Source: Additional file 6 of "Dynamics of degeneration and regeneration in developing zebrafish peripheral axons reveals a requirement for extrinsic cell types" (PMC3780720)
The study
The authors cut pLL axons with a two-photon laser in living, anaesthetised zebrafish larvae about 3 days old, film the nerve afterwards, and test what immune cells, Schwann cells and target hair cells do in axon degeneration and regeneration.

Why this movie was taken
It looks at the nerve's target cells after the nerve is cut. Hair cells sit in small sense organs called neuromasts and are contacted by pLL axons. The larva carries two transgenes: neuroD::EGFP labels pLL axons and brn3c::GFP labels hair cells. Both are green fluorescent proteins, shown together in one greyscale channel. Single panel; each frame is a projection of a confocal stack, 20X objective. The caption says one image every 20 min from 78 to 96 h after fertilisation; the file has 36 frames, fewer than that would give, so the exact span is unsure. No clock or scale bar is visible in the frames supplied. The authors added a yellow arrowhead. The paper does not identify the broad bright band.

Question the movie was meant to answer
Does cutting the nerve affect the hair cells already present, or the production of new ones?

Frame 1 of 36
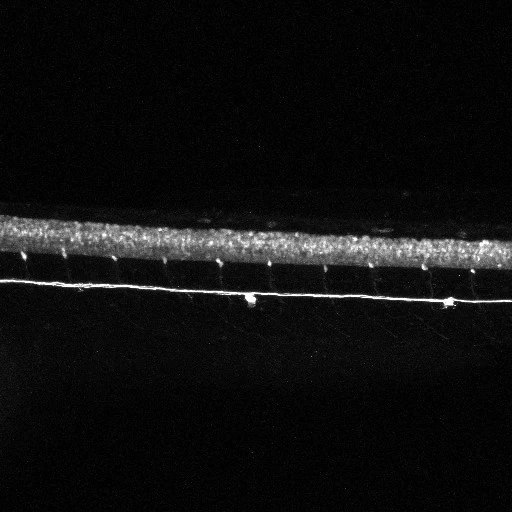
The posterior lateral line is a water-flow sense: hair cells in each neuromast turn bending of their bundles into transmitter release onto afferent axons, whose cell bodies lie in a ganglion behind the ear. Here neuroD::EGFP shows those axons bundled as one thin nerve along the flank, and two compact bright clusters sit against it, neuromasts whose brn3c::GFP hair cells cannot be separated from axon endings because both reporters share the channel. The broad speckled band is probably spinal cord packed with neuroD-positive neurons. The small cells repeated once per segment along its lower edge, each with a fine process, are probably dorsal root ganglion neurons, a separate sensory system.

In other work, axons cut off from their cell bodies fragment after a delay, while neuromast support cells keep producing hair cells. The experiment asks whether existing hair cells survive, and new ones still form, without the nerve.

At this moment the nerve is continuous across the field, with no gap or beading, although its strands separate slightly along one stretch. Either it has not been cut, or the cut lies outside the field and the severed axons have not yet broken down. Both neuromasts still have their bright clusters, giving the baseline for comparison.

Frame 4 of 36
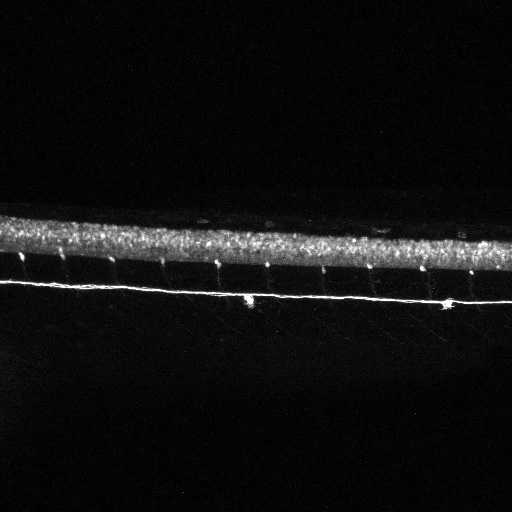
The nerve is still structurally intact about an hour on (three intervals, if the caption's 20 min holds): its axons run unbroken past both neuromasts, with no beads, gaps or retreating ends. If these axons have already been severed outside the field, they are in the silent phase before Wallerian degeneration. In other neurons, a cut axon survives while it still holds the short-lived NAD-making enzyme NMNAT2. As that runs out, SARM1 becomes active and destroys the remaining NAD, and the axon then fragments quickly. An uncut nerve would look the same, so this movie cannot yet tell the two apart.

Both neuromasts keep their bright clusters, with no sign of hair-cell loss or addition. The more central cluster looks slightly narrower, but its outline varies from frame to frame, and hair cells and axon endings share the signal, so I would not read that as denervation. The putative dorsal root ganglion neurons are also unchanged, a useful reference for general tissue health.

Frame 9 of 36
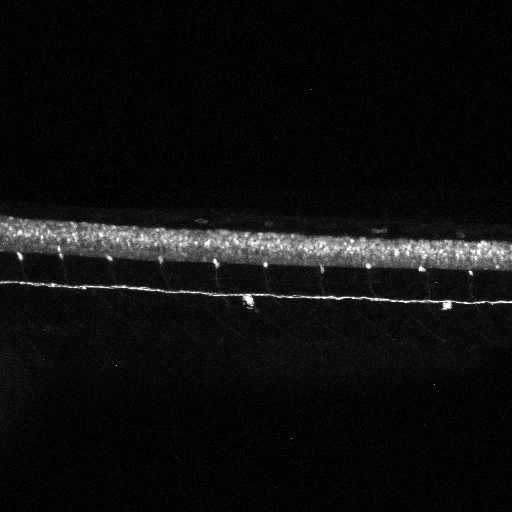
The lateral line nerve is probably entering the first stage of degeneration, which makes it more likely that these axons have been severed outside the field. Over roughly 100 min at the captioned interval, the nerve becomes thinner, dimmer and unevenly bright along its length, with the change clearest from about frame 6 onward, and the strands that had lain apart become hard to tell from one another. It has not broken. The putative spinal cord and dorsal root ganglion neurons keep their brightness, so bleaching or focus drift across the whole field is unlikely, though a local focus change is possible. In other severed axons, calcium entry and calpain cut the cytoskeleton, causing swellings before fragmentation; the unevenness fits that, but does not show it.

Both hair-cell clusters persist. The one farther along the nerve has lost its spiky outline and is now compact and more distinct from the nerve, perhaps because axon endings have withdrawn or broken down while the brn3c::GFP hair cells remain. No new hair cell can be identified.

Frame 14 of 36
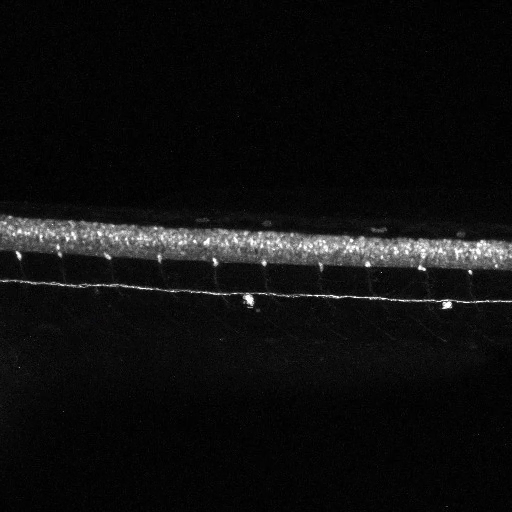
A new body begins to shine beside the lateral line nerve, while the axons keep thinning without breaking. The body lies about three segments from the central neuromast, on the side away from the other organ. It is barely above background around frame 10 and unmistakable by frames 12–14. It is probably one or more young hair cells starting to express brn3c::GFP in a developing neuromast. A bud of axon material is possible, though the nerve beside it is losing signal.

Over another 100 min or so at the captioned interval, the nerve loses roughly a quarter of its signal and becomes more uneven, yet it runs unbroken past both established neuromasts. Once SARM1 drives NAD loss in severed axons they break up quickly, and in zebrafish lateral line axons the break-up requires Sarm1 and follows the cut within hours (PMC6992705). This slow, steady decline therefore fits a lag phase better than fragmentation. The putative spinal cord is unchanged, so general bleaching or a whole-field focus change does not explain it.

Both established clusters persist, with no sign that their hair cells are dying. A small faint body just beyond the central cluster, hinted at in frame 9, now stands apart more clearly. It could be a young hair cell, a displaced hair cell or axon material; it is too dim to count as new hair-cell production.

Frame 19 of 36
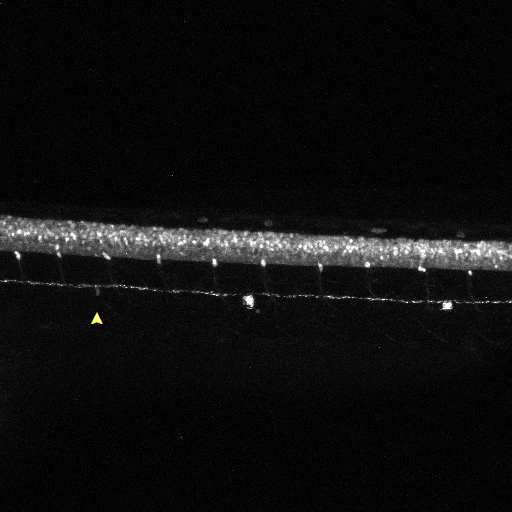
The lateral line axons have now entered fragmentation, so they were almost certainly severed outside the field, and the thinning seen earlier probably belonged to the lag phase. The nerve stays a mostly continuous line through about frame 17, then becomes a row of beads and small gaps along the whole visible stretch within roughly 40 min at the captioned interval. That near-synchronous collapse fits SARM1-driven self-destruction, though this movie does not show the molecules. The putative dorsal root ganglion neurons keep their cell bodies and processes, so the damage is selective.

Both hair-cell clusters remain bright and compact while their axons break up. At the arrowhead, a faint body beside the nerve, already just visible in frame 14, slowly brightens and lengthens. It is probably one or more young hair cells switching on brn3c::GFP in a developing neuromast; because it precedes the beading, axon debris is less likely. The faint body near the central cluster has not clearly brightened.

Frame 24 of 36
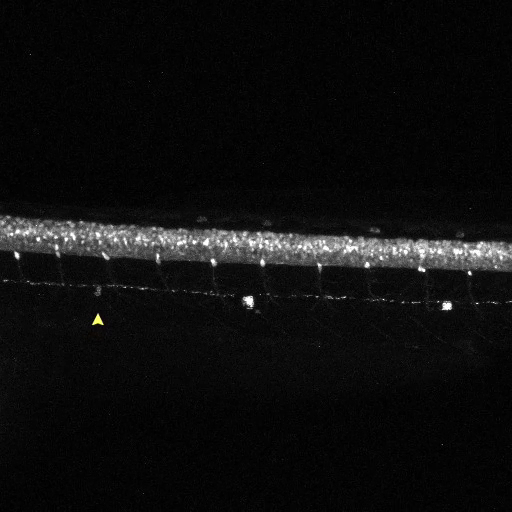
The severed lateral line axons finish fragmenting and pass into clearance. Most of the loss falls in the first three intervals, by frame 22; after that the broken trail fades only slowly. Over the whole 100 min or so at the captioned interval, the share of the nerve's path that has gone dark rises from about an eighth to half. The emptiest stretch flanks the central neuromast, where the trail was already weaker when the axons broke. Cells unlabelled here are probably engulfing the pieces, and acidic phagosomes would also quench GFP, though leakage from ruptured fragments could contribute. In other work on this nerve, Schwann cells take up and digest fragments (PMC6992705), while debris removal is delayed without leukocytes but not without Schwann cells (PMC4214607). No continuous regrowing axon is visible.

At the arrowhead, the young body nearly doubles in signal, broadens and becomes two-lobed, while the axon beside it fades. This opposite trend favours hair cells switching on brn3c::GFP over axon debris. The two lobes may be a sister pair, since hair cells are born in pairs and a neuromast starts with a single pair (PMC2637426), but no division is seen.

Both established hair-cell clusters stay bright and compact, so these cells outlast the breakup of their nerve, at least so far.

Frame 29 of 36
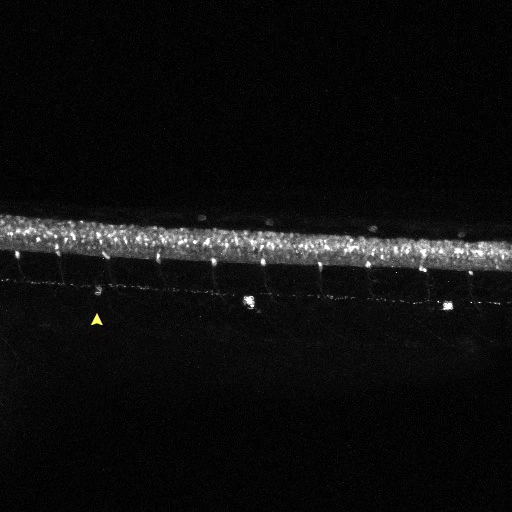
The severed lateral line axons are still being cleared, and this phase is slower than the collapse. Gaps opened and spread over about five intervals, whereas since then the remaining row of beads has dimmed only gradually. Breakup probably runs as a fast programme inside each axon, while removal depends on how quickly surrounding cells, unlabelled here, engulf and digest the pieces. In frame 26 a bright elongated fragment lies off the nerve's path, toward the belly, and in frame 27 a bright fragment sits nearer the central neuromast; by frame 28 neither remains. This could be one piece of axon carried by a moving phagocyte, but two single-frame sightings cannot show that they are the same object. No continuous regrowing axon has appeared.

At the arrowhead, the young cells gain roughly half as much signal again and their lobes become more distinct, as expected if hair cells keep accumulating brn3c::GFP. They do so beside broken axons, so differentiation can continue without an intact nerve. Because their signal began before fragmentation, this does not show that production can start without one, although in other work hair cells still form and become polarised in the complete absence of neurons (PMC2637426).

Both established clusters persist with no visible hair-cell loss, and the faint body near the central one remains dim, so it still cannot be counted as a new hair cell.

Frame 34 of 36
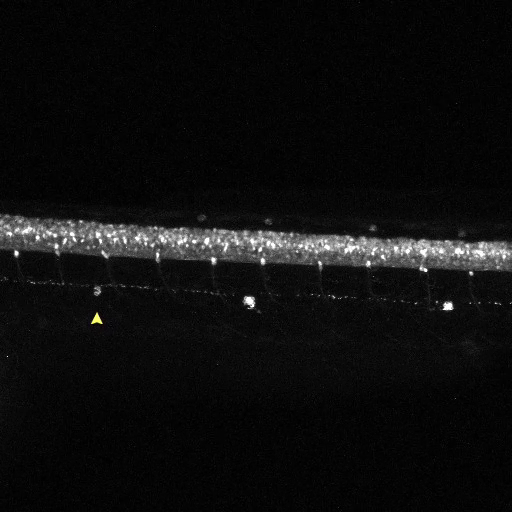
The young cells at the arrowhead keep accumulating reporter while the denervated hair cells hold steady and debris clearance slows further. The young cells gain about a quarter more signal over roughly 100 min at the captioned interval, most of it by frame 31, and then run nearly level. Their bright curved edges around darker centres suggest two adjoining cells outlined by membrane, with the brightest line where they meet. The commonly used brn3c reporter carries membrane-targeted GFP, which would explain this. Their rising signal many frames after fragmentation further weakens the axon-debris reading, since the neighbouring debris has faded.

The severed axons remain a row of beads that changes little overall. The path beside the central neuromast is still the emptiest stretch, and the beads flanking the other neuromast now thin as well. No continuous regrowing axon has entered, so any regenerating axons have not yet visibly reached these neuromasts.

Both established clusters stay bright and compact, so hair cells survive this early period of denervation. Their signal reports presence, not synaptic health or function, and later loss remains possible.

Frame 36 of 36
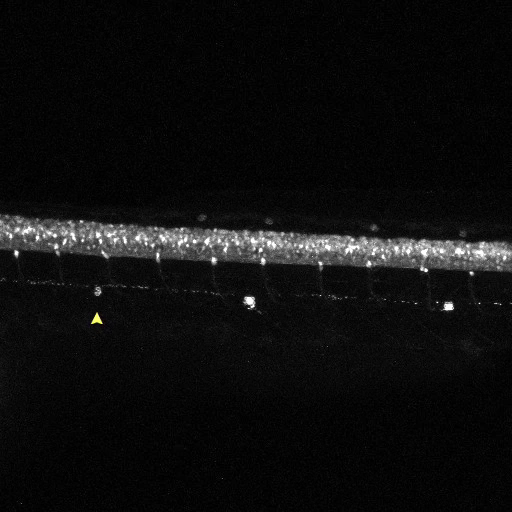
The lateral line system has barely changed over these last two intervals and ends the movie without an intact nerve, with its hair cells still present. The severed axons remain a sparse row of fragments, with differences no larger than frame-to-frame flicker, so engulfment and digestion of debris are still incomplete. No continuous regrowing axon has arrived.

Both established clusters stay bright and compact, and the two-lobed young cells at the arrowhead keep their signal or gain slightly. Together these suggest that hair cells need no intact nerve for short-term survival, and that newly differentiating ones can keep building up reporter beside a nerve that has broken down. Whether axons ever contacted these young cells cannot be seen. This probably reflects control by support cells and local signals within the neuromast rather than by the axon.

The limits are the short span after fragmentation, the absence of an uncut comparison here, and the start of the new cells' signal before the axons broke up. Slower production, synaptic changes or later loss would not be detected.

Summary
Neuromast hair cells detect water flow and pass the signal to pLL axons, which depend on their cell bodies in a ganglion behind the ear. Here the axons, almost certainly cut outside the field, stayed continuous through about frame 17. This was a lag of at least 5 h of filming at the captioned 20 min interval, although the span is uncertain. They lost signal steadily from about frame 6. Gaps then opened along the whole visible nerve within frames 17–19 (about 6 h) and spread until about frame 22. That pattern fits an internal self-destruction programme; in other work on this nerve, breakup requires Sarm1 (PMC6992705), but the molecules are not shown here. Debris clearance, probably by Schwann cells, macrophages or other phagocytes, was slow and still incomplete at frame 36 (about 11 h 40 min). Both hair-cell clusters persisted. Beside the nerve, a faint body that emerged around frames 10–12 brightened through the rest of the movie and was two-lobed by frame 24, probably a pair of young hair cells expressing brn3c::GFP. The putative dorsal root ganglion neurons survived, so the damage was selective.

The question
The movie answers it partly. Existing hair cells were not visibly lost: both clusters persist from frame 1, through fragmentation at frame 19, to frame 36. Production also appears to continue after the cut. The young cells at the arrowhead emerge around frames 10–14, and about three quarters of their final signal is added after frame 19, while the axons beside them disintegrate. In the study's companion film of a larva whose hair cells were ablated before the cut, a similar two-lobed, outlined pair brightens after the axons beside it have disappeared, which supports reading the arrowhead body as hair cells. However, the signal here began before fragmentation and the precursors may have been committed before the cut, so a need for earlier innervation is not excluded. Without an uncut control or cell counts, the movie cannot detect a slower rate of production. It also does not test synapses, function or later survival.

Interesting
1. Gaps open along the whole visible nerve within about two intervals, frames 17–19, with no clear order along its length. This suggests a shared timer, but 20 min sampling could miss a fast wave. The study's two-minute film of a single axon shows something different: the half farther from the cell body breaks up about an hour before the nearer half, each almost at once. A bundle of axons that end at different organs might blur such steps. I am fairly sure of the timing. Imaging every minute with single axons labelled, a calcium sensor and sarm1 mutants would test this.

2. Debris is sparsest beside the central neuromast, and this is already so by frames 19–22, as the axons break, rather than arising late. A thinner or differently lying bundle at that spot is therefore at least as likely as faster local clearance. I am fairly sure of the pattern but unsure of the cause. Labelling macrophages, Schwann cells and support cells, then removing each type, would separate these possibilities.

3. A bright elongated fragment lies off the nerve's path in frame 26, and a bright fragment appears nearer the central neuromast in frame 27 only. It may be one piece of axon carried by a phagocyte; in other work, highly mobile axon fragments in this nerve were not all associated with macrophages, and neutrophils were suggested (PMC6992705). My confidence that the two are one object is low. Faster imaging with macrophages and neutrophils labelled would show what carries them.

